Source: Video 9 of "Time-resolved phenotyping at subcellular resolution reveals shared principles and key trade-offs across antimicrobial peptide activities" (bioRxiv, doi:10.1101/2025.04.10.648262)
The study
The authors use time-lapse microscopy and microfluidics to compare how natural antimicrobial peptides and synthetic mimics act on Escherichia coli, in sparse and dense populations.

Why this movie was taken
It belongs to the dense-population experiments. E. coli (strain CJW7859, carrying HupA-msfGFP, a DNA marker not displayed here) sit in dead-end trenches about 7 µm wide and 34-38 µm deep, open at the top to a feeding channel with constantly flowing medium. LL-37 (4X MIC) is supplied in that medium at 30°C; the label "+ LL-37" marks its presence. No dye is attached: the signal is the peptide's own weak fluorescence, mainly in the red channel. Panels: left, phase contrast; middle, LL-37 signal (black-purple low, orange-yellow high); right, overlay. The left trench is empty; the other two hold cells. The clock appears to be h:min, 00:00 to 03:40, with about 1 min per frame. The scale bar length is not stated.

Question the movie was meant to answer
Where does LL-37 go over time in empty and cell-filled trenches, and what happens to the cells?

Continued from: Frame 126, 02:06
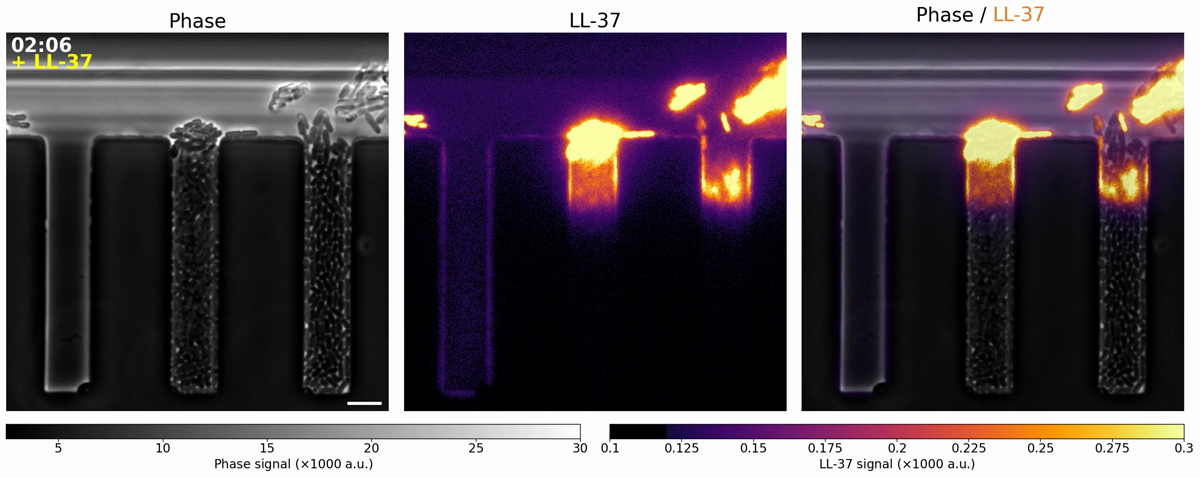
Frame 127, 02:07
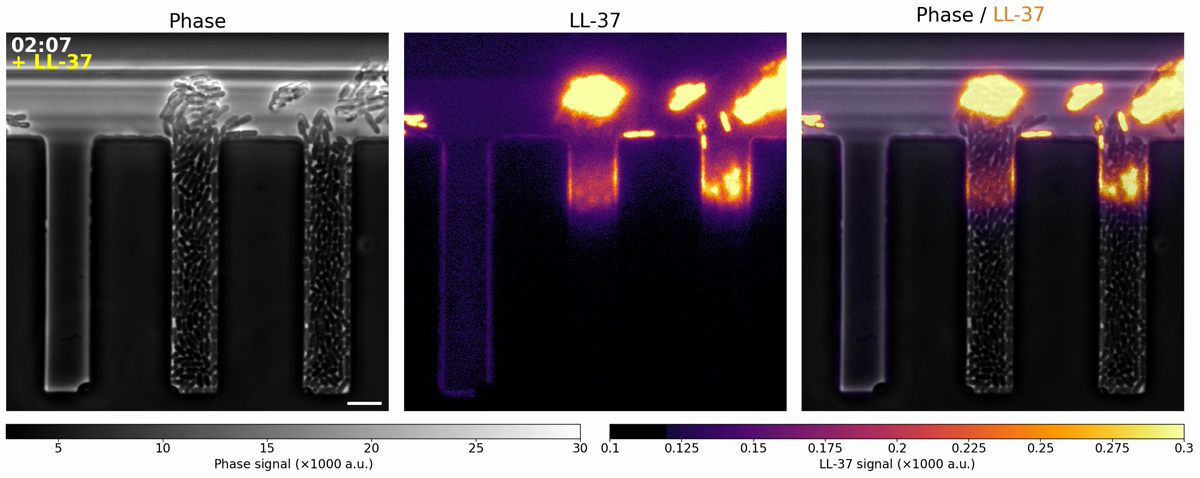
The middle *E. coli* population has now ejected its LL-37-loaded plug, as its neighbour did at 01:53. The saturated cap jumps about 7 µm almost straight out of the mouth, still compact, and a column of phase-dark, barely labelled rods follows it. The shift fades with depth: cells near mid-trench move about 2 µm or more, and those at the floor hardly at all. Growth over one minute cannot cover that distance, so this is the expansion of a compressed column, in which shielded cells had stored pressure behind the jammed dying cap until it gave way. The deeper rods, previously overlapping, now look less compressed and are individually resolved. The outward path favours pushing over flow drag.

The LL-37 band stays at the same depth and only dims, while cells that had lain within it now sit at the mouth with little signal. Most of the band is therefore probably on trench surfaces; glare from the departed plug or labelled cells leaving could explain the dimming. The ledge rod stays behind, probably stuck to the wall.

At the right-hand mouth, a rod that was just beginning to glow saturates.

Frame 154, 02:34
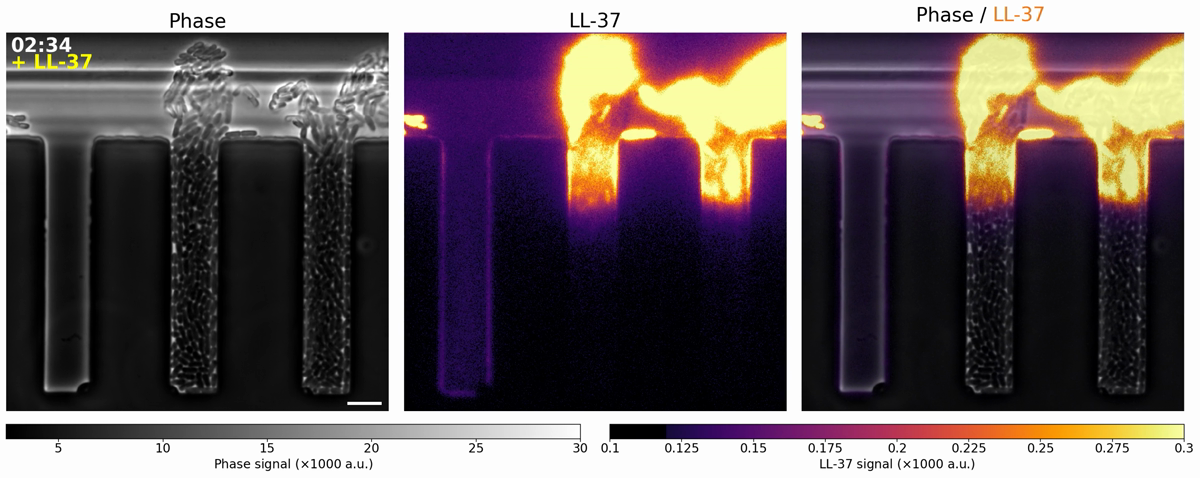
LL-37 is now overtaking the *E. coli* in both exposed necks, while siblings below the front, still near one-third depth, stay unlabelled and phase-dark. In the middle neck, a rod on the upstream flank saturates by 02:25, and saturation then spreads along that flank to the mouth by 02:34. The neck's core lags, so exposure to passing medium probably sets the order of envelope failure. At the right-hand mouth, flooded rods merge with the expelled clusters, and saturation extends into the trench.

The middle cap moves outward about 4 µm, mostly after 02:21 and mainly by creeping, with one step of roughly 1 µm at 02:29. The column below follows in proportion to its distance from the floor, at close to the pre-treatment rate, which fits continued growth of the shielded cells, although drag may help. This outward conveyor of peptide-binding cells could help hold the front in place.

The bands brighten strongly, from the mouth side in the middle trench, as peptide reaches the new mouth cells. My surface-binding explanation is therefore incomplete: streaky, rod-like signal suggests cells load there too, though glare adds some. The right-hand patches stay put, still favouring surface-bound peptide or stuck cells.

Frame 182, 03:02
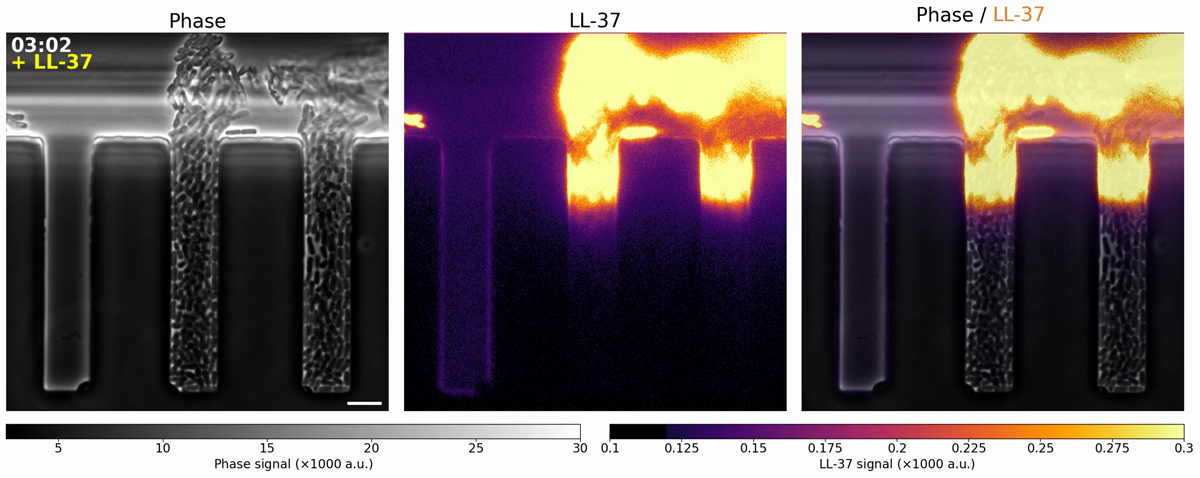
The right-hand *E. coli* population has expelled another layer, while shielding still holds LL-37 near one-third depth in both occupied trenches. Between 02:42 and 02:44, rods burst several micrometres into the channel, where they fan out and show only moderate signal through 03:02, so exposure again precedes full loading.

A second, different shift follows at 02:56-02:58, when both columns move outward by 1-2 µm together and fluid gaps open among their deeper rods. The empty trench and channel change appearance over the same minutes, so one shared cause, perhaps a pressure or flow change as loaded clusters bridge the channel, is likelier than pressure released by the earlier burst. Focus also changes, so cell shrinkage cannot be inferred.

Both bands progressively saturate while their inner edges creep inward by about 1 µm at most, some of which may be blur from the brighter signal. The right-hand band's dim patches survived the burst, and the rods now outside are dimmer than the band they probably passed through, which again favours peptide held on trench surfaces or stuck cells. The middle neck's lagging core also fills, but its deep column is nearly still before the shared shift, so outward growth there may have slowed or jammed. Siblings below the front remain phase-dark and essentially unlabelled.

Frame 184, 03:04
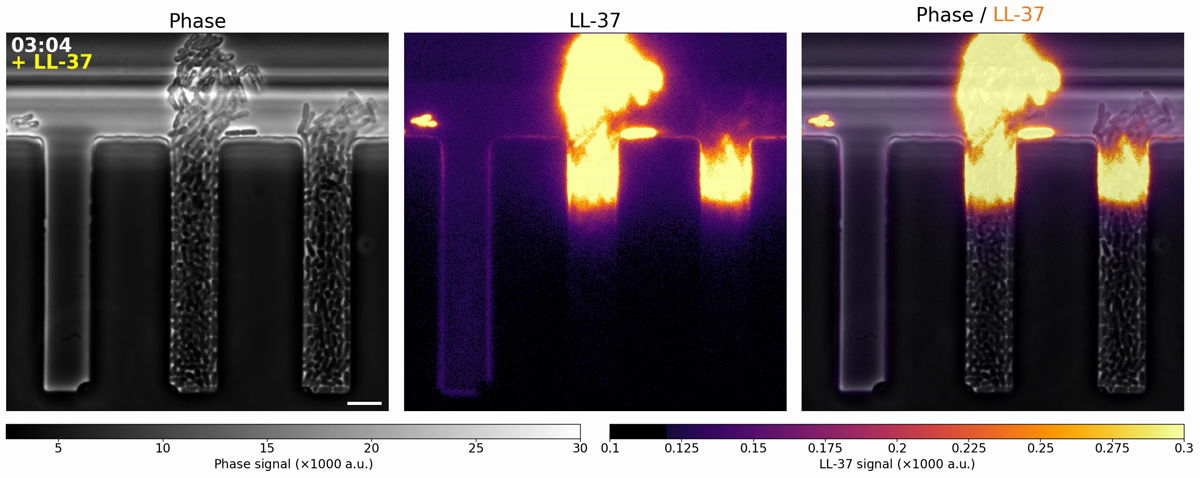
Flow has stripped away the right-hand *E. coli* population's LL-37-loaded outer cluster in two steps: the downstream part is gone by 03:03 and the rest by 03:04. This is too fast for growth, so drag probably broke the dead or dying aggregate loose. It carries bound peptide away and re-exposes the rods fanned out at the mouth.

Those rods prove to be barely labelled once their saturated neighbours leave. I therefore overestimated their loading at 03:02, because much of that moderate signal was glare. They have probably resisted flooding for about 20 minutes outside, either because their envelopes still hold or because upstream cells, including the persistent middle cap, capture peptide first.

The saturated right-hand band survives the loss, so it is not glare from the cluster. With dim rods beyond it, peptide fixed on surfaces or stuck cells remains likely. The front does not advance, and deeper siblings stay unlabelled and phase-dark.

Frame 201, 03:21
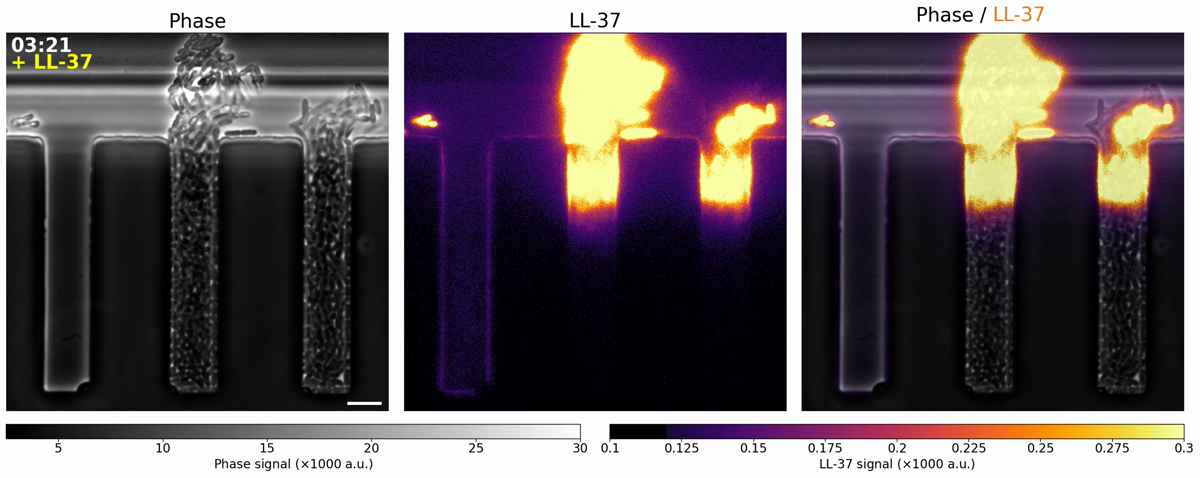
Loss of the outer cluster is followed by LL-37 flooding the right-hand trench's exposed *E. coli*, while siblings below the front stay unlabelled. A rod at the mouth saturates by 03:07. Downstream rods follow, including one separate from the other bright cells that goes from faint to saturated between 03:10 and 03:13, so a flooded neighbour is not required. By 03:18 saturation joins much of the downstream fan. The timing suggests that the lost cluster had been absorbing peptide, although accumulated envelope damage could also explain it. Flooded rods keep their outlines, so envelope failure has not dismantled them.

Upstream rods remain dim, which weakens my 02:34 idea that facing the flow sets the order of failure. The middle neck's lagging downstream flank also saturates.

Both columns now advance only weakly: about 1 µm near the mouth in 17 minutes, roughly a third of the untreated pace, and not detectably in the inner half of the trench. Deeper cells may be jammed against the caps or growing more slowly, perhaps because nutrients are short. Being phase-dark and unlabelled shows shielding, not continued growth.

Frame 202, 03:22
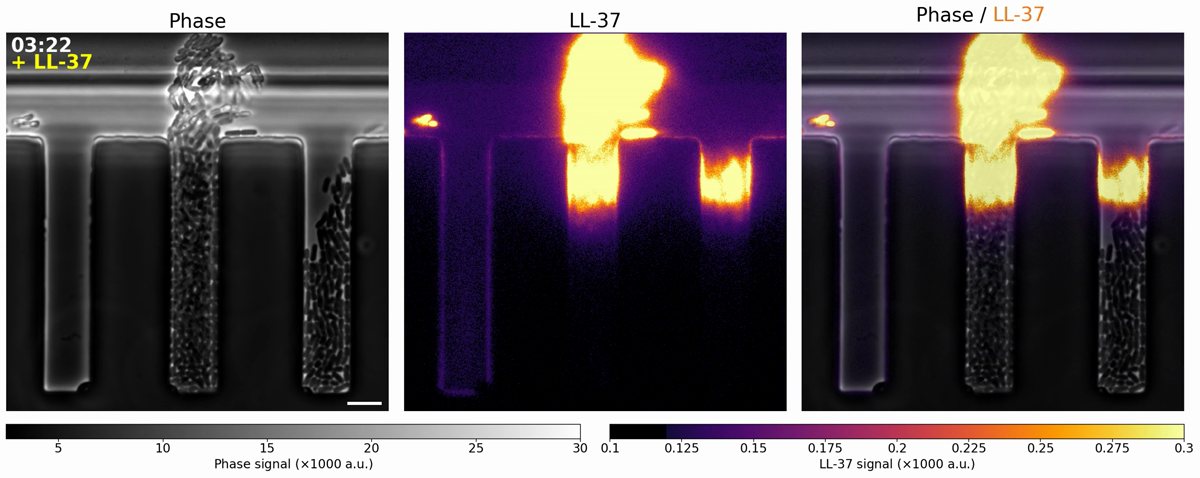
The right-hand *E. coli* population has abruptly lost its outer layers, leaving LL-37 behind on the trench. Within a minute, the channel fan disappears and fluid opens down to about 15 µm below the mouth on the upstream side, while a wedge of rods remains along the downstream wall. Growth cannot empty a trench. Flow drag probably pulled out an entangled mass, perhaps helped by stored pressure; the remaining rods look looser and better resolved, which fits decompression.

The deeper LL-37 band stays saturated at the same depth, even where phase now shows clear fluid. This is the strongest evidence yet that much of it is bound to trench surfaces, or to residue too thin to see. I therefore gave the cells too much credit for its brightening at 02:34.

The remaining rods stay phase-dark, and no signal has advanced among the deepest ones. They have lost much of their shield, so whether LL-37 now penetrates further directly tests how far outer cells were protecting them. The middle population, still capped, is unchanged.

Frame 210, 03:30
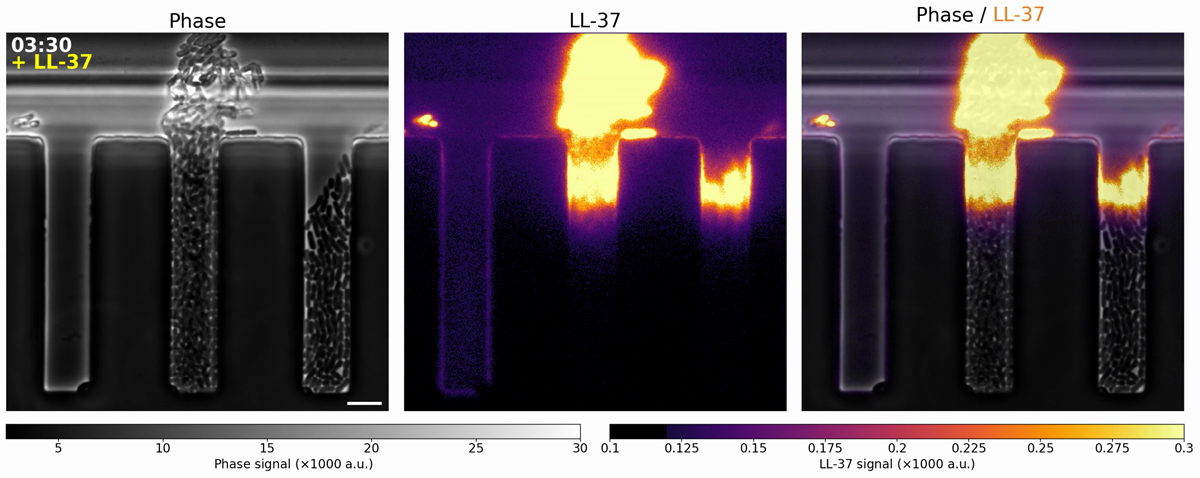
The remaining right-hand *E. coli* are refilling the space vacated at 03:22, so the shielded siblings are probably still growing. Their front advances gradually, by 2-5 µm along the upstream side, closing much of the fluid cleft, while rods against the downstream wall hardly move near the mouth. Growth at the untreated pace would supply about 1.5 µm in eight minutes. Deeper cells do move outward by roughly 1 µm, so growth can account for part of the refill, and repacking sideways into the cleft for the rest. That deep cells move again once the mouth is open favours jamming over growth arrest as the reason for the stall noted at 03:21.

With much of the shield gone, LL-37 creeps only about 0.5 µm deeper. The remaining cells and binding surfaces may suffice to capture it, but eight minutes is short given the long delays before earlier flooding.

The middle column slides outward by nearly 3 µm near its mouth, faster than untreated growth, so a jam may be easing. A dimmer, phase-dark zone widens behind its cap while the bright band stays at the same depth: less-loaded cells are probably sliding past surface-bound peptide. The right-hand band thins from its mouth side, perhaps through desorption or removal by moving cells.

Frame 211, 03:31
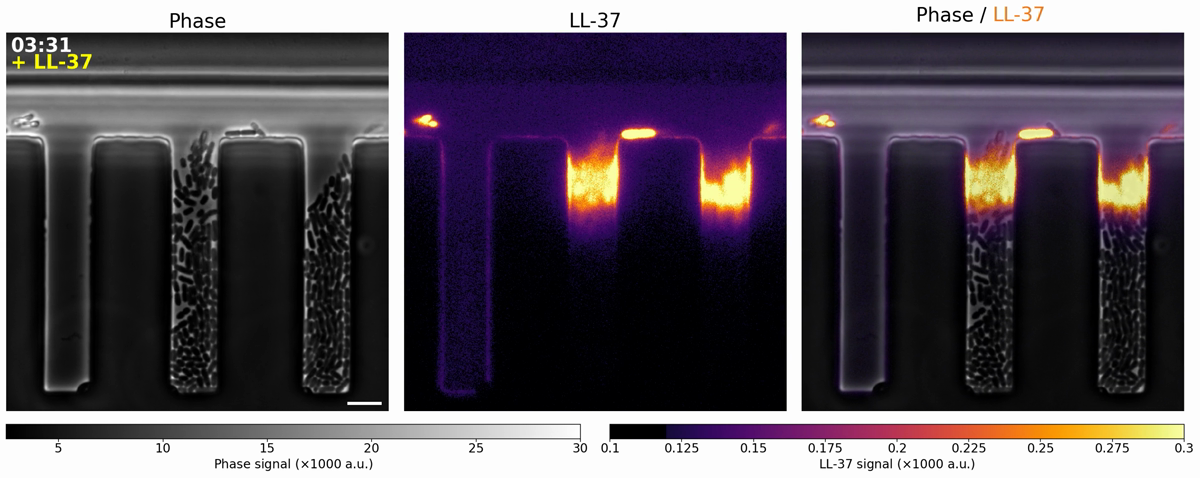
The middle *E. coli* population has now lost its whole LL-37-loaded cap, exposing shielded siblings to the flow. Because the mass vanishes within a minute, drag probably tore it away as a linked aggregate of flooded cells, perhaps helped by growth pressure from behind. The column below loosens at once: rods that had overlapped separate, fluid pockets open along much of the trench and a few rods lean out of the mouth. The right-hand rods and the empty trench look the same as a minute earlier, so this is release of packing pressure rather than a focus change, and it shows how tightly the cap had confined the cells below.

The rods at the mouth are phase-dark and only weakly labelled, so they were not flooded along with the cap. The LL-37 band keeps its depth while the cells rearrange, again favouring surface-bound peptide. It dims and turns patchy, so glare from the cap, departed cells, or both had added to its earlier saturation.

The front has not moved deeper, and the right-hand population barely changes. With this upstream sink gone, both populations may now meet more peptide.

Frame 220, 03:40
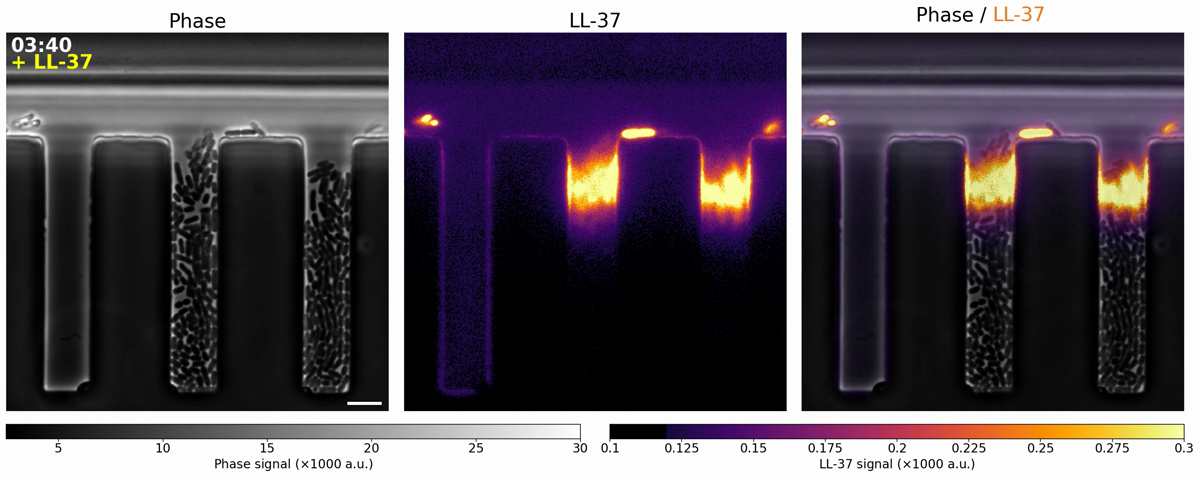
The shielded *E. coli* still supply fresh cells to the exposed mouths, and LL-37 has not overtaken them after almost three hours at 4X MIC. With the caps gone, the columns are moving outward again: in both trenches cells near mid-depth advance about 1 µm in eight minutes, at least as fast as before treatment. This is the best sign yet that deep cells kept growing, although relaxation of earlier compression could contribute.

In the right-hand trench the sloping front creeps up until 03:37. Then, within one minute, rods on the upstream side jump several micrometres to a nearly level front 3-5 µm below the mouth. That is too fast for growth, and fluid opens behind them, so they probably slipped or were pulled rather than being pushed. These rods are phase-dark and weakly labelled, although they sit beyond a saturated band whose stepped outline stays put.

The middle band brightens again until about 03:35 but only partly regains its capped level, so it is still collecting peptide, while glare and lost cells explain the rest of its dimming.

Neither front goes visibly deeper. Nine minutes is within earlier delays before flooding, so the newly exposed middle rods may yet fail. Deep cells are protected from LL-37, but their viability is untested here.

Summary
*E. coli* packed in dead-end trenches take up LL-37 at the open end, while siblings below remain unlabelled and phase-dark. Before treatment, both columns expanded outward by roughly 30-45% per hour, as growth would produce, and flow removed mouth cells. LL-37 began to appear on the far side of the channel at 00:52-00:54. Exposed mouth and ledge cells saturated the display by 01:14, probably as their envelopes failed and binding sites inside the cell opened to peptide; the ledge pair shortened slightly as it loaded. Saturation spread cell by cell with variable delays.

From about 01:23 the front among cells stayed near one-third depth. Behind the loaded middle plug, shielded cells were compressed in both directions until about 01:47. Columns then ejected loaded caps abruptly at 01:53 (right) and 02:07 (middle). Flow later tore away loaded or outer cells at 03:03-03:04, 03:22 (right) and 03:31 (middle), after which deep cells moved outward again. At 03:40 weakly labelled rods lay at or just below both mouths, beyond a peptide band that had kept its depth while cells moved past it.

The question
The movie answers this partly. Where LL-37 goes is clear: it reaches the floor of the empty trench by about 01:32, outlining its walls (01:53), but among cells its bright front creeps only from about 27% to 37% of the depth by 03:40. A dim tail inside the occupied trenches fades out near half depth, and the innermost cells show no detectable signal.

Capture by outer cells best explains this shielding. In other work, growth-inhibited *E. coli* absorb and retain LL-37 and so spare their neighbours (PMC6298785), and growth does not recover after flooding (PMC6338858). In the study's companion LL-37 movie with SYTOX Green, only cells at and just below the mouth become stained, which supports envelope failure in the caps and intact envelopes beneath. Still, cell-bound and surface-bound peptide cannot be fully separated here, glare inflates neighbouring signal, and dilute peptide may lie below detection. Deep columns probably kept growing, but viability was not measured.

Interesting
1. The LL-37 band stays at fixed depth while cells slide past it (01:53, 02:43, 03:22, 03:40), and it stays bright where cells have left. Trench walls or stuck residue may hold peptide and add to the shield. I am fairly confident that much of it is not on moving cells, but unsure what holds it. Test: flush out the cells and image the band, or passivate the walls.

2. Populations shed loaded caps in sudden bursts (01:53, 02:07). Growth below a jam may store pressure, so survivors expel a dying, peptide-rich layer. Compression before release, and a column that loosens afterwards with displacement fading toward the floor, make this fairly likely for those bursts. Shared shifts in both trenches (00:37, 02:56-02:58) show that pressure or flow also moves cells. Test: vary flow, or block growth in deep cells with a bacteriostatic drug.

3. Some rods stay dim for ten minutes or more beside saturated siblings, and then fill within minutes (01:53-02:06, 03:04-03:13). This could reflect gradual envelope damage with a threshold, differences between cells, or neighbours capturing peptide. Other work found abrupt uptake at times spread over about 30 minutes, more often late in the division cycle (PMC6298785). The delay is clear, the cause uncertain. Test: track isolated cells with a membrane-integrity dye alongside LL-37, and relate delay to cell age or size.

